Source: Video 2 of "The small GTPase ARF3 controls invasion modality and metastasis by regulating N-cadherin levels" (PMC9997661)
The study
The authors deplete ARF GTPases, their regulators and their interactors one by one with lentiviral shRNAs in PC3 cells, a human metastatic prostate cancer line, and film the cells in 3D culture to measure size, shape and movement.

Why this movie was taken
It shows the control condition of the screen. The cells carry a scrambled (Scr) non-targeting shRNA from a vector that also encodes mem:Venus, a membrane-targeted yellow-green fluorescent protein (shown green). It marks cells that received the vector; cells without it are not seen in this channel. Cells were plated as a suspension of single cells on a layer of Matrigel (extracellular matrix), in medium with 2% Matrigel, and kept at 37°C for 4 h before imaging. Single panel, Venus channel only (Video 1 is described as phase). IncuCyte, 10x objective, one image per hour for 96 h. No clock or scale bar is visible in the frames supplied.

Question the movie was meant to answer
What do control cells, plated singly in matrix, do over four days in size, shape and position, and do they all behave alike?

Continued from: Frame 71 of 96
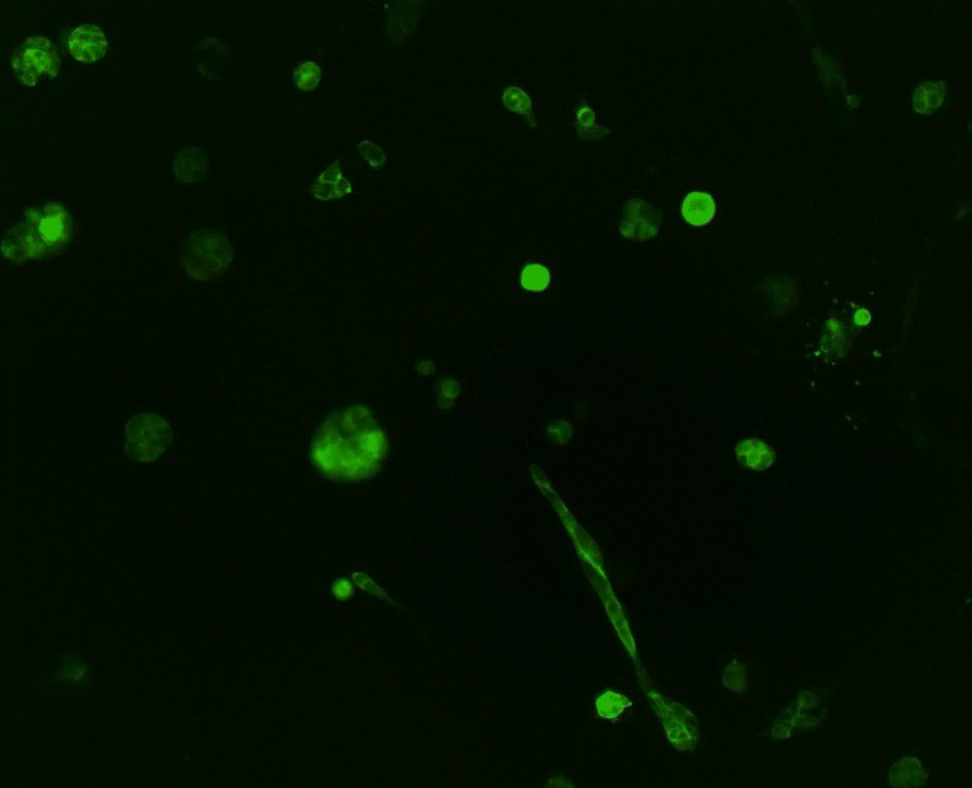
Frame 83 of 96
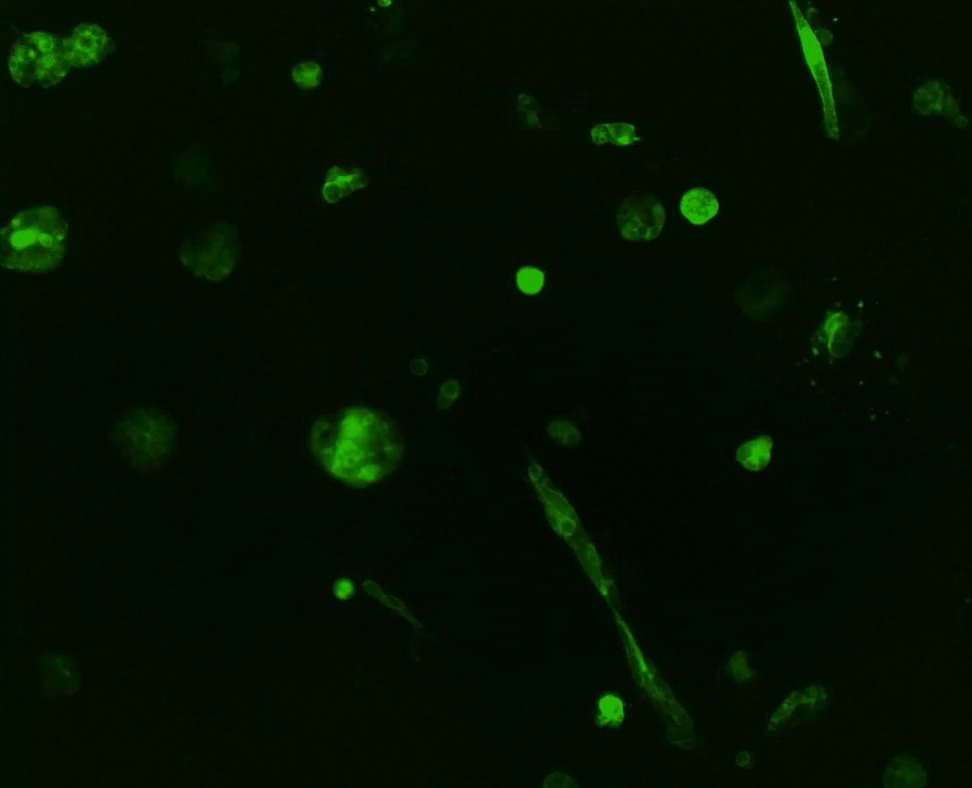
The migrating cord now absorbs the rosette it recruited. Over about eight hours the neck widens, the rosette's rounded body narrows to a taper, and its cells become part of one multicellular strand, probably as traction draws them into line. The cord then pinches near its middle while rounded cells bulge its upper half, so tension is unevenly shared.

Contact remains reversible near the upper edge: two small groups meet, stay lined up as a cord for about six hours, then part within an hour, leaving a dim group behind. A large bright spindle crawls in nearby within roughly four hours. The single-file row instead contracts into a compact clump, and the two cells of the divided spindle pull clear of their round partner.

The two upper-left rosettes enlarge into contact, and the left-edge mass rounds again. A dark gap in the large left mass lasts only about two hours, arguing against a stable lumen.

In the particle-surrounded group, the bright sphere flattens back against its neighbours and becomes a curved cell that changes shape hour by hour. It was therefore probably a living cell rejoining; passive uptake of a dead one would explain such active reshaping less well.

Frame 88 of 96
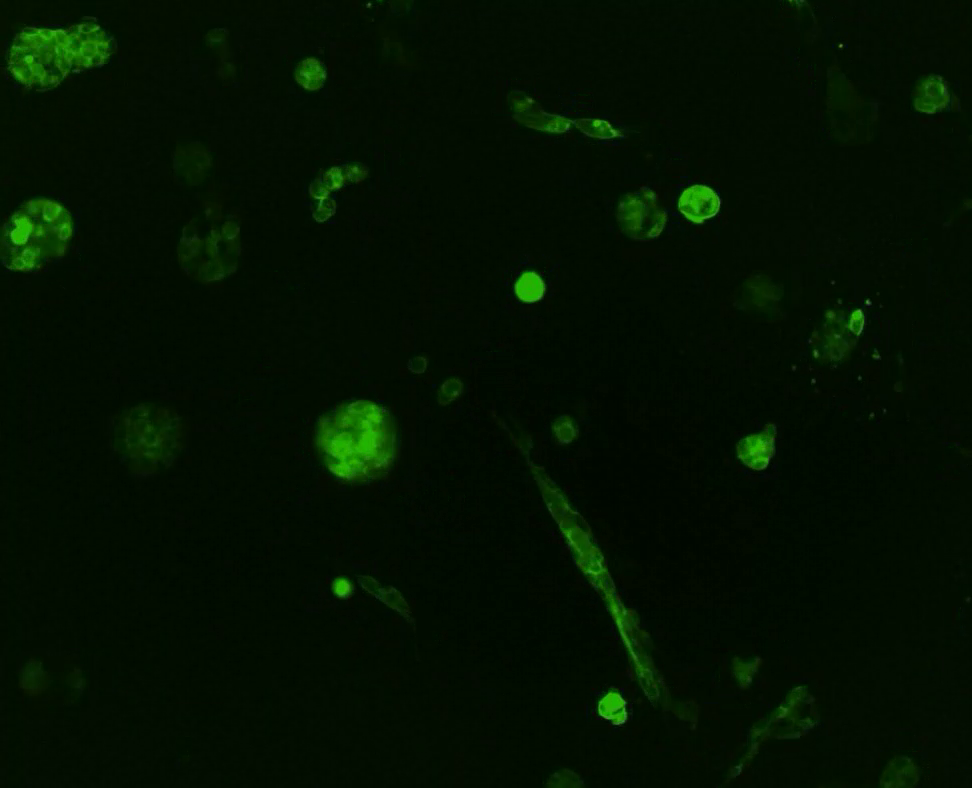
The multicellular cord now evens out its tension and shifts as a unit. Its midline pinch persists for about three hours, then fills as cells apparently redistribute along it. Its upper end sends out a fine process while the lower end draws back, leaving a dim fragment or cell behind, which fits new adhesion at one end and release at the other.

Contacts keep reversing. The two groups near the upper edge rejoin within about three hours as an elongated pair with a narrow neck, and the compact clump reopens into a beaded row. The lower-right cluster extends toward a lone round cell within about two hours and probably incorporates it. The bright spindle crawls out of view.

The upper-left rosettes instead broaden their contact into one bilobed mass, so large aggregates also form by fusion. The large left mass closes its dark gaps and rounds further.

In the particle-surrounded group, the curved cell gathers within about two hours into a small rimmed body at the margin, as a living cell drawing in its edges would.

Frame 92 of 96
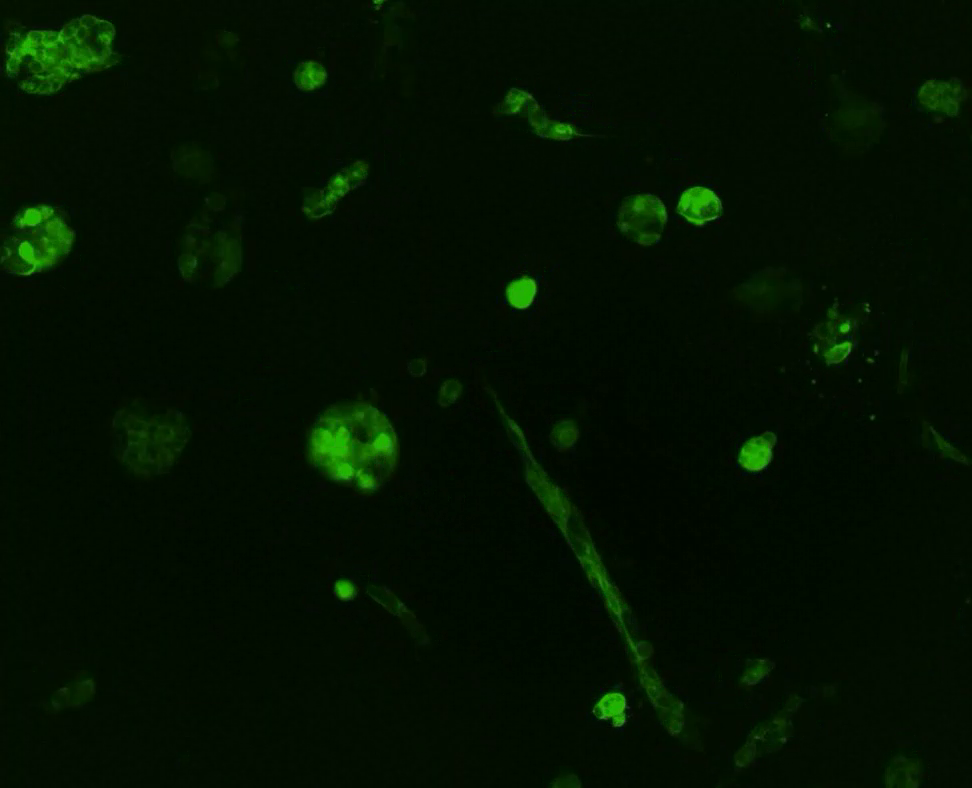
The cord now pulls out at both ends, so its lower-end withdrawal was temporary and my "shifts as a unit" reading was incomplete. Its upper tip becomes a stronger process while its lower cells advance over about three hours toward the dim material they had left, as traction at both poles would predict. A small rounded cell also appears along its flank.

Large aggregates remain fluid too: bright cells rearrange within an hour in the large left mass and dark gaps reopen, so their closure was not final; dim or unlabelled cells could occupy them. The fused upper-left mass becomes lobed rather than rounding up.

The beaded row straightens into a compact column, and the neck near the upper edge thickens as its two groups draw together. Two spindles enter at the right, briefly align as a thin chain, then separate. In the particle-surrounded group, the rimmed body crosses to the opposite side within about two hours and a compact bright dot separates from it. Such travel suggests a living cell crawling over or between its neighbours; the dot may be a shed or engulfed fragment.

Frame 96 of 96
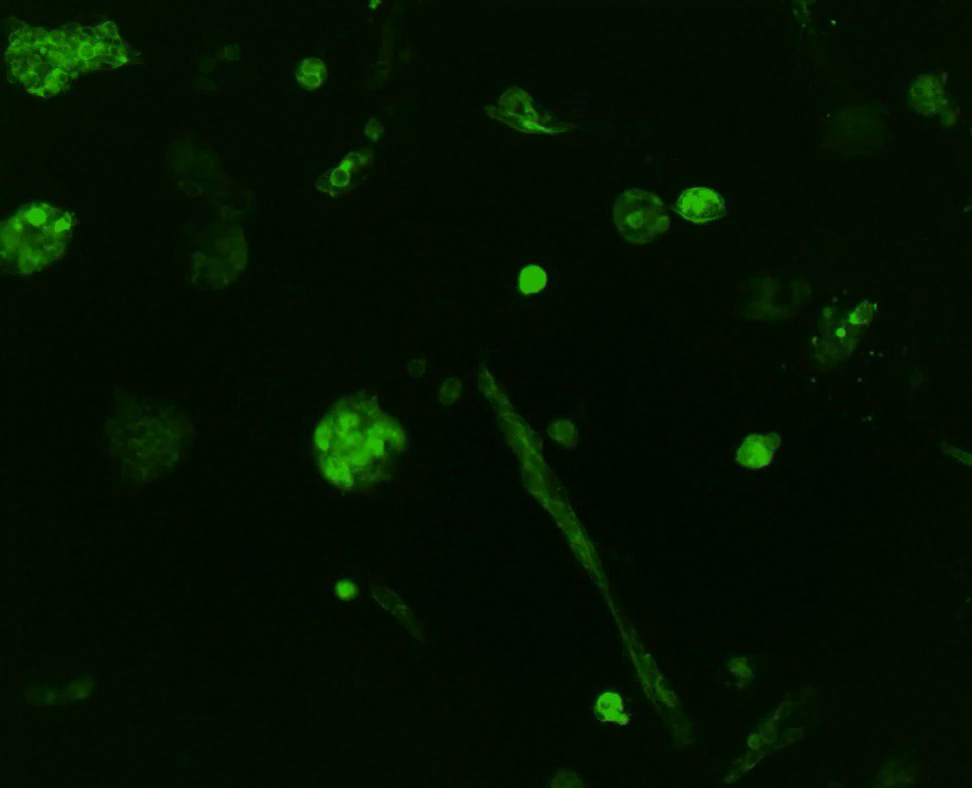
The cord finishes by redistributing cells rather than simply lengthening: over about three hours its fine upper process fills with cells, while a stretch lower down thins to a narrow bridge, probably because both ends are anchored as cells crawl upward. The flank cell is no longer distinct and may have joined.

The solid-bright sphere elongates within an hour, shifts its body forward, then withdraws its tail and rounds up, so it can complete a short crawl and was never truly inert. The rimmed body circles to the far margin of the particle-surrounded group, strengthening the living-cell reading.

Contact still goes both ways: the column releases a small cell, while the two groups near the upper edge close their neck into one wedge. The large left mass fills its dark gaps again.

After four days, these controls behave as a spectrum, from near-stationary singles to growing, fusing clusters and an invasive-looking cord, with some cells switching between states.

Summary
PC3 control cells balance matrix traction, cell–cell cohesion and division, and the balance differs from group to group. At the start of imaging, 4 h after plating, most are round singles or small groups. By 4–11 h some crawl, collide and form loose, partner-swapping chains, while others divide in place. By about 23 h the left cord has contracted into one mass, probably through actomyosin tension. Around 39–46 h a few cells die: one beside the central strand bursts into a membrane ghost, and one in the strand probably fragments. By 46 h rosettes with several membrane borders sit beside spindles and a stretched strand about six starting cell diameters long. Between roughly 52 and 82 h that strand lengthens, touches a rosette and absorbs it into a multicellular cord, reaching about 18 starting cell diameters by 95 h. Meanwhile the left mass grows to nearly four cell diameters across, and two upper-left rosettes fuse. Contacts stay reversible to the end, and the large masses keep rearranging without a stable lumen. Integrins, junctions and actomyosin are inferred, since only membrane is labelled.

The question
Control cells do not behave alike. Some stay small and near-stationary, some grow in place into rosettes, some build clusters by collision and fusion, some extend as spindles or a cord, and a few die; groups also switch between these states. This agrees with other work, where PC3 acini are variably round, locally spread or spindle-shaped (PMC7955138). One proposed source is cadherin type: an E-cadherin-rich PC3 subclone stayed spherical in Matrigel, while an N-cadherin-rich one elongated and migrated (PMC3554680). The movie answers clearly that behaviour is heterogeneous: compare frame 1 (mostly round cells), frame 12 (chains beside doublets), frame 47 (rosettes, spindles and strand) and frames 83–96 (large masses, fusion and cord). It answers only partly how common each behaviour is, or how much growth comes from division versus joining. This is one field, imaged hourly. The phase movie of the same field shows that, by a rough count, nearly half of the cells carry little or no visible Venus at the start, so many groups are mosaics whose dark members are missed here. It cannot show what ARF depletion changes.

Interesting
1. The cord recruits a compact rosette (frames 59–83). In earlier live imaging, PC3 chains began as spherical aggregates that protruded and elongated (PMC7955138); here a compact group is instead drawn into a strand that already exists. I am confident of the incorporation, but not of the mechanism. Mixed-colour cells would trace who enters; laser-cutting the neck or inhibiting myosin II would test tension.

2. The solid-bright sphere near the centre shows no visible division over four days, yet makes a short crawl late on (frames 92–96). It enlarges slightly and remains a single round body in phase as well, so I am fairly confident it stays undivided. It could be quiescent, senescent or burdened by very high Venus expression. A nuclear label, a cell-cycle reporter and senescence staining would distinguish these.

3. The right-hand group is surrounded by membrane-positive particles for days, yet it thrives: in phase its area more than doubles between frames 17 and 96, and it becomes a spreading colony in which one bright cell rounds up, rejoins and circles its dimmer neighbours. Its survival as a group is clear; the particles could still come from one early dying cell, shedding or neighbour debris. Caspase and annexin V reporters, with faster high-magnification imaging, would separate these.

